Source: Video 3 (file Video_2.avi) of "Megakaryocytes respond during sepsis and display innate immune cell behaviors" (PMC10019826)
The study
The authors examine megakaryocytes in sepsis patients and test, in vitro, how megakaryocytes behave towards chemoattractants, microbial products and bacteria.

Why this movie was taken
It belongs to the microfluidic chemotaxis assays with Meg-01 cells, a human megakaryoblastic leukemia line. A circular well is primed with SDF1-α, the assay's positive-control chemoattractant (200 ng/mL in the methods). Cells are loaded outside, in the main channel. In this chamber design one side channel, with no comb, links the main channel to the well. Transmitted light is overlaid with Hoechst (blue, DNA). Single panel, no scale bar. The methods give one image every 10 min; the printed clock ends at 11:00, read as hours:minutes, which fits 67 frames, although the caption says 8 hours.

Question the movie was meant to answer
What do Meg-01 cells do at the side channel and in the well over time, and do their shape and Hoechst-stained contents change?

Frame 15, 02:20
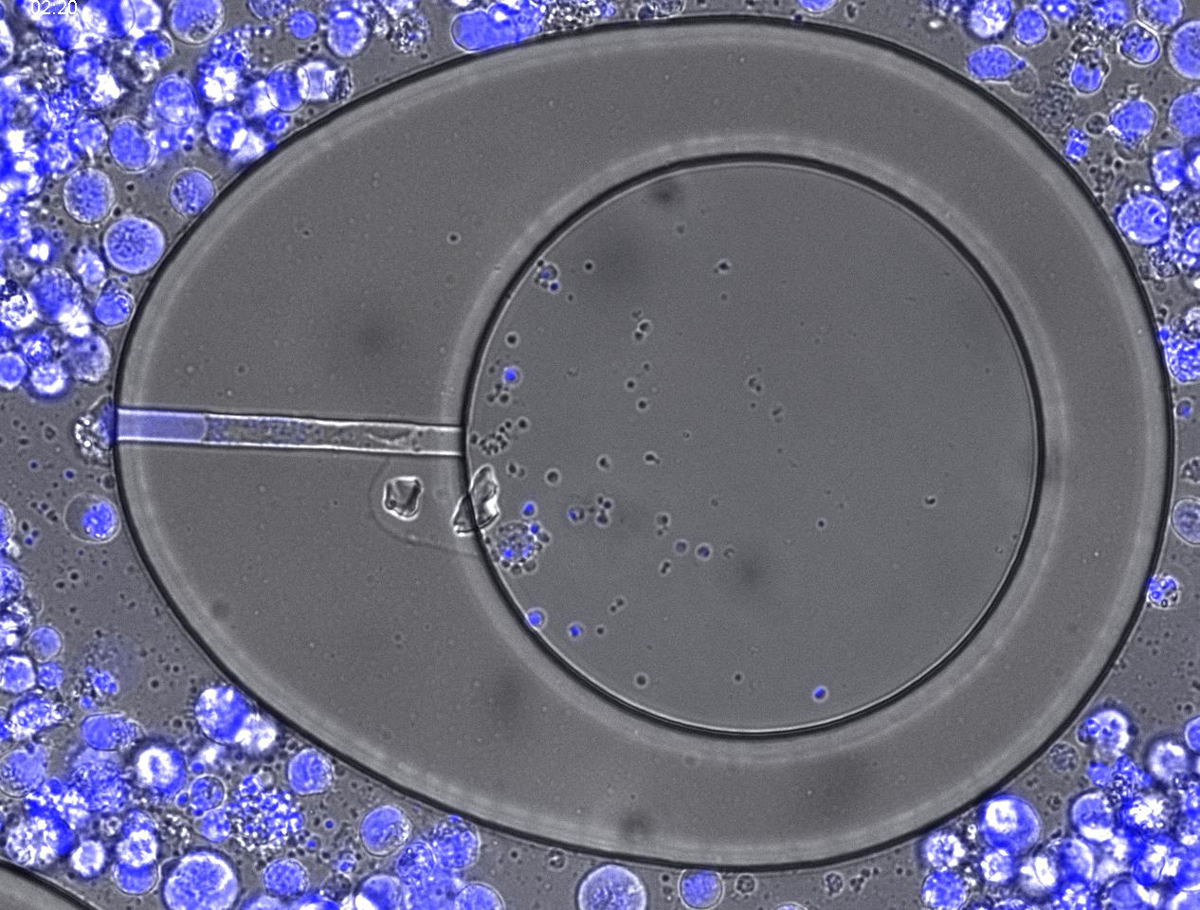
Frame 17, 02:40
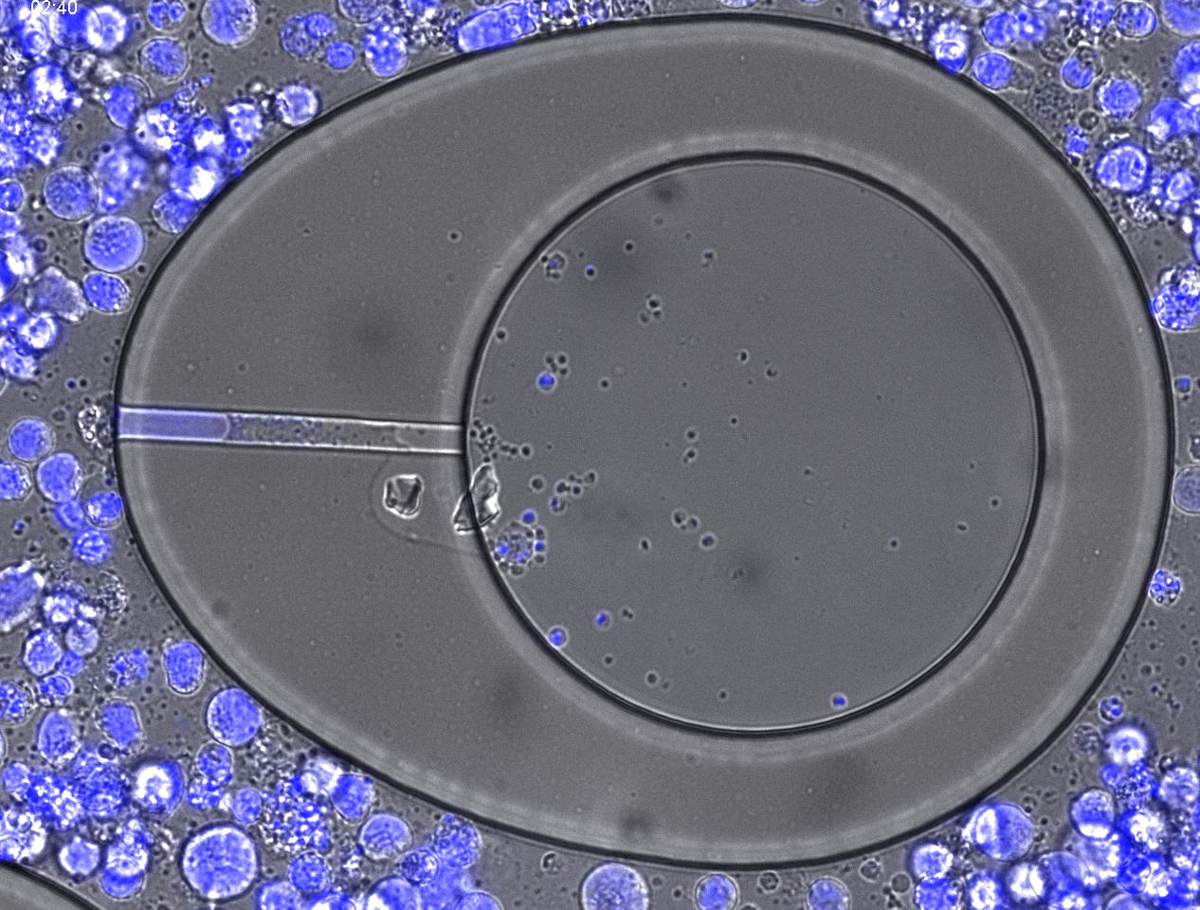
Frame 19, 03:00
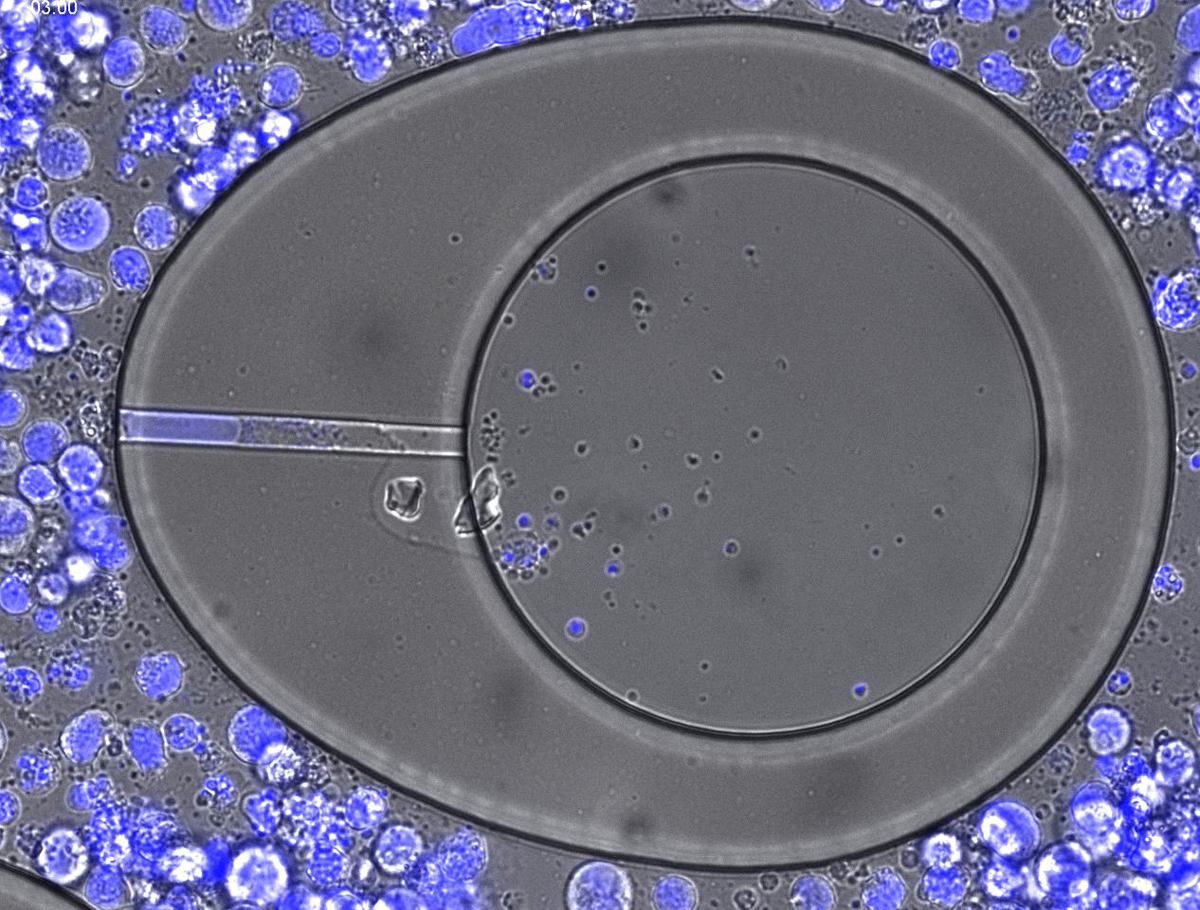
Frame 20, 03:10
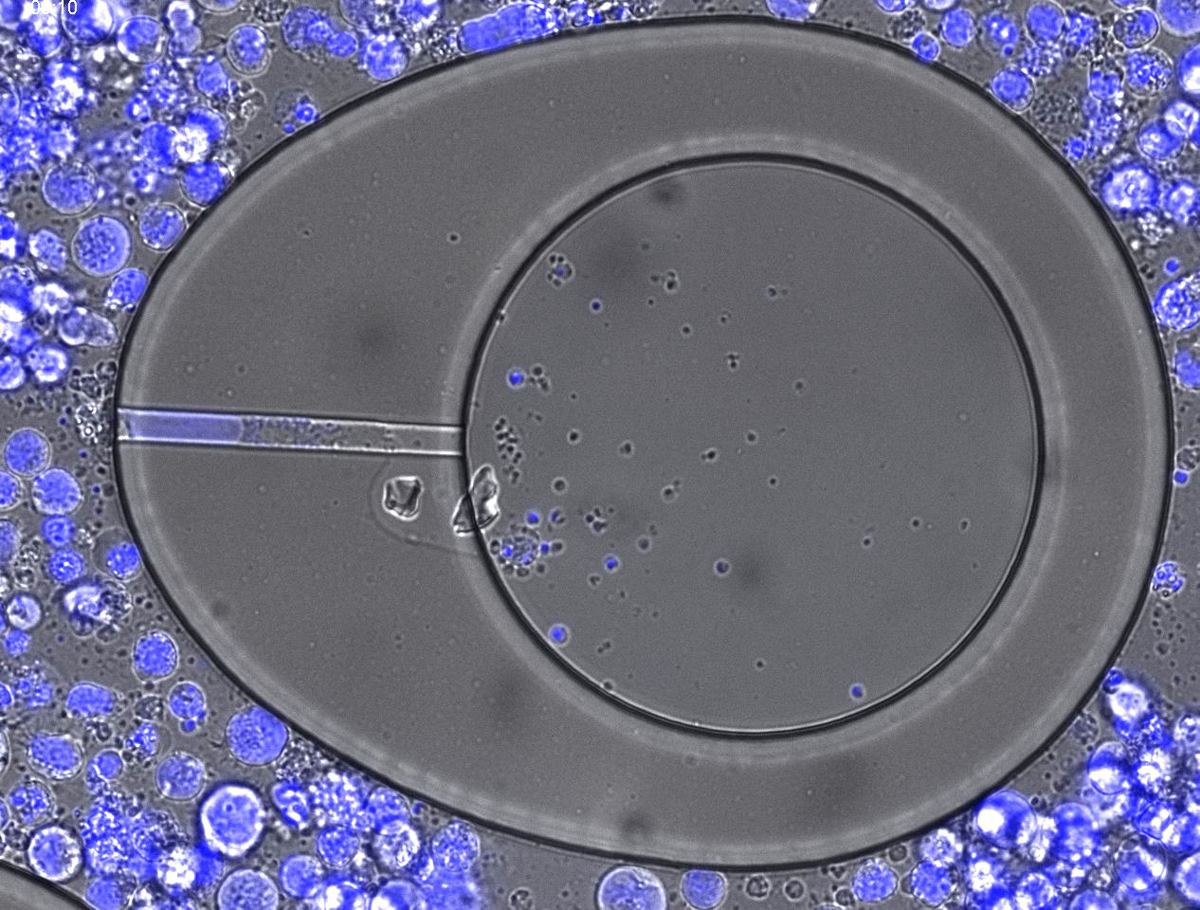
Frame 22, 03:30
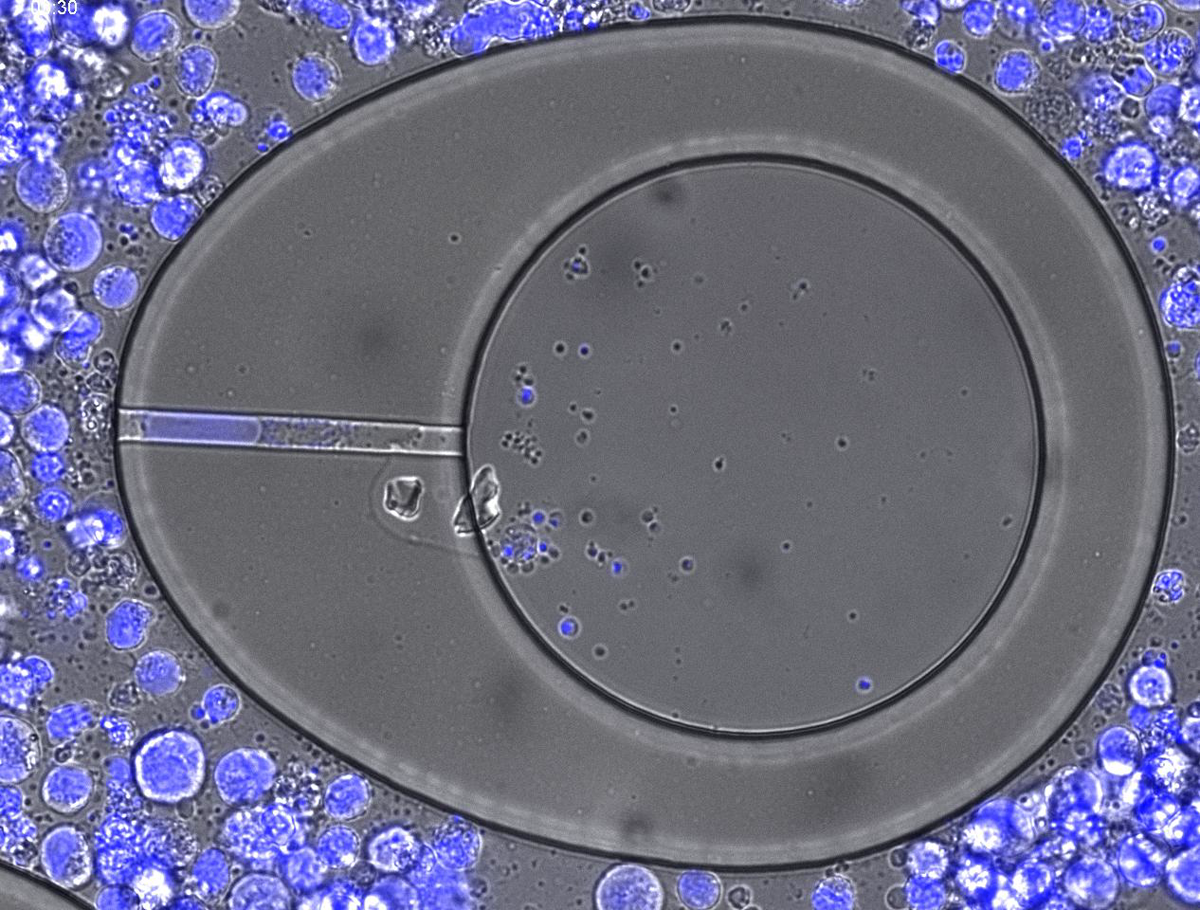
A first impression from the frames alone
Front and nucleus first move toward each other, then lock at a fixed spacing once the nucleus is fully confined. Seen: between about 02:20 and 03:00 the ruffled front retracts from its 90% surge and becomes a smooth transverse margin, while the nucleus still advances. After the 03:50-04:30 stall, the two advance together about 42-43% of the passage apart, through slips, stalls and creep. Inference: the switch from ruffled to smooth front coincides with the nucleus entering completely. The nucleus may seal the passage and isolate a pressurised front compartment, changing the cell from ruffling protrusion to a piston-like or adhesion-independent mode. Known from other work: nuclear pistoning in confined fibroblasts pressurises the front; I do not know of it being shown in megakaryoblasts. Constant spacing alone would also follow from incompressible fluid trapped between plug and margin, so the opposed movement is the more informative part.

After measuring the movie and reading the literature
Cell front smooths, then keeps pace with nucleus
In one giant blood-forming cell squeezing into a narrow channel, the ragged front pulled back into a blunt edge and then stayed at a nearly fixed distance from the nucleus for almost four hours, but why it did so is untested, and at least three other cells kept ragged fronts while wholly inside their channels.

What is untested comes first. Nothing here measures pressure, actin, membrane or volume, there is no inert-plug control, and the full sequence is seen in one cell. The cause of the switch is therefore inference.

What is seen is clear. A very large Meg-01 cell crawls into a passage towards an SDF1-alpha well, sending out a ragged front that darts ahead and falls back. When most of the nucleus has entered, the ragged front pulls in and becomes one blunt edge. Front and nucleus then creep on together.

After drift correction the kymographs show these boundaries. Between 02:20 and 03:10 the nucleus advances about 36 px while the margin retreats about 27 px, and spacing falls from 61% to 43% of the passage. Texture behind the margin drops between f15 and f16. From f23 to f45 spacing is 144.0 +/- 1.3 px. A different nuclear edge gives about 146-155 px, so 'fixed' means within a few per cent. Per-row margin scatter, contaminated by device features, did not show the switch. The final spacing was reached at f20-21, before the stall, and broken briefly at f22. An earlier fall-back occurred at f11-13.

The proposed mechanism, a nuclear seal that pressurises the front, is not supported. In its favour, the switch falls within 10-20 minutes of full nuclear entry. Against it, the nucleus spanned the visible width about 50 minutes before ruffling stopped. At least 3 of about 10 other cells seen in channels kept ragged fronts while wholly inside (Videos 1, 3 and 5). That control has limits: it is by eye, in another device with other stimuli, and those nuclei are not shown to seal. The only other cell in the same device is in view for about three frames. Granules lag the nucleus with distance, but few pairs are usable and fluid could slip past them.

The simplest account is withdrawal of thin fingers into a column that fills the passage, after which roughly constant volume holds the spacing. Against a strict version, nuclear length rises from 105 to 112 px. Loss of protrusive drive is a real alternative: the cell slows to near rest, and the one similar smooth cell, in Video_4, later fragments.

The paper describes rearrangement and a stuck cell, not this sequence. The nearest opened work is a review of nuclear pistons; its primary papers could not be opened. What is left as new is a one-cell time course.

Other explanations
1. Nuclear piston (first reader's mechanism). About 0.12.
For: the nucleus spans the visible channel width, and the switch falls within 1-2 frames of full entry. This timing match is real but is one event.
Against: the nuclear front spanned the visible width by about f10 (01:30) while ruffling continued about 50 min. The front retreats, and no blebs are seen at 10-min sampling. Granule speed falls from 2.75 px/frame at the nucleus to about 1.5 at 60-70 px ahead, on 4-5 usable pairs of 16; wall-held granules could lag moving fluid, so this is weak. At least 3 other cells ruffle when wholly inside, but their nuclei are not shown to seal, and device and stimuli differ. Pressure: not testable here.

2. Loss of protrusive drive (lost gradient, exhaustion, early decline). About 0.25; can coexist with the best account.
For: slowing to near rest by f60-67; one other smooth creeping cell (1 of 1, Video_4) later fragments.
Against: hours of further advance, no fragmentation here. Gradient not measured.

3. Flow or hydrostatic pushing of a passive plug. About 0.05. Not tested; the back-step and stall do not settle it.

4. Drift, focus or tracking artefact. About 0.03. Drift was corrected and independent features agree on direction, though absolute spacing depends on the edge definition.

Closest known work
Nearest opened: PMC12867410 (passages read), a review stating that under confinement the nucleus can act as a piston pressurising the front, citing PMC5248932, PMC5223602 and PMC7793582, and that the pressure can open ion channels and stabilise long protrusions. Same: nucleus, confinement and front linked. Differs: here the front retreats and pressure is unmeasured. Those three primary papers could not be opened.
PMC10019826 (opened, source): same movie; rearrangement and stuck cell, no nucleus-to-front analysis.
PMC6211653 (passages read): megakaryocytes enter sinusoids as large protrusions in vivo through internal membrane fusion at the leading edge; no microchannel or nucleus-front spacing.
PMC12675006 (one passage read): nuclear deformation as a switch in confined breast cancer cells; no front-spacing result found.
PMC5051935 (abstract only): Dictyostelium switches from pseudopods to blebs in resistive settings; not to a smooth front.
PMC10457269 (abstract only): model of adhesion-independent confined migration with a nucleus.
Left as new: only the one-cell time course of retraction, texture switch and near-fixed spacing in a megakaryoblastic cell.

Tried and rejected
First crops used wrong rows and missed the channel. Patch tracking of the margin jumped 14 px at f34-35 near the bright device ring and was replaced by difference-based margins checked on frames. Per-row margin scatter did not separate ragged from smooth, and was contaminated, so it is reported but not used. Granule velocities beyond 70 px were too poorly correlated; a static speck near x 370 was excluded. Automatic blue detection failed on Video_3, where cells are visible, so front shape there is by eye in transmitted light. Filled area or volume ahead of the nucleus was not measured. Searches found no megakaryocyte microchannel study with this measurement, weak evidence of absence.

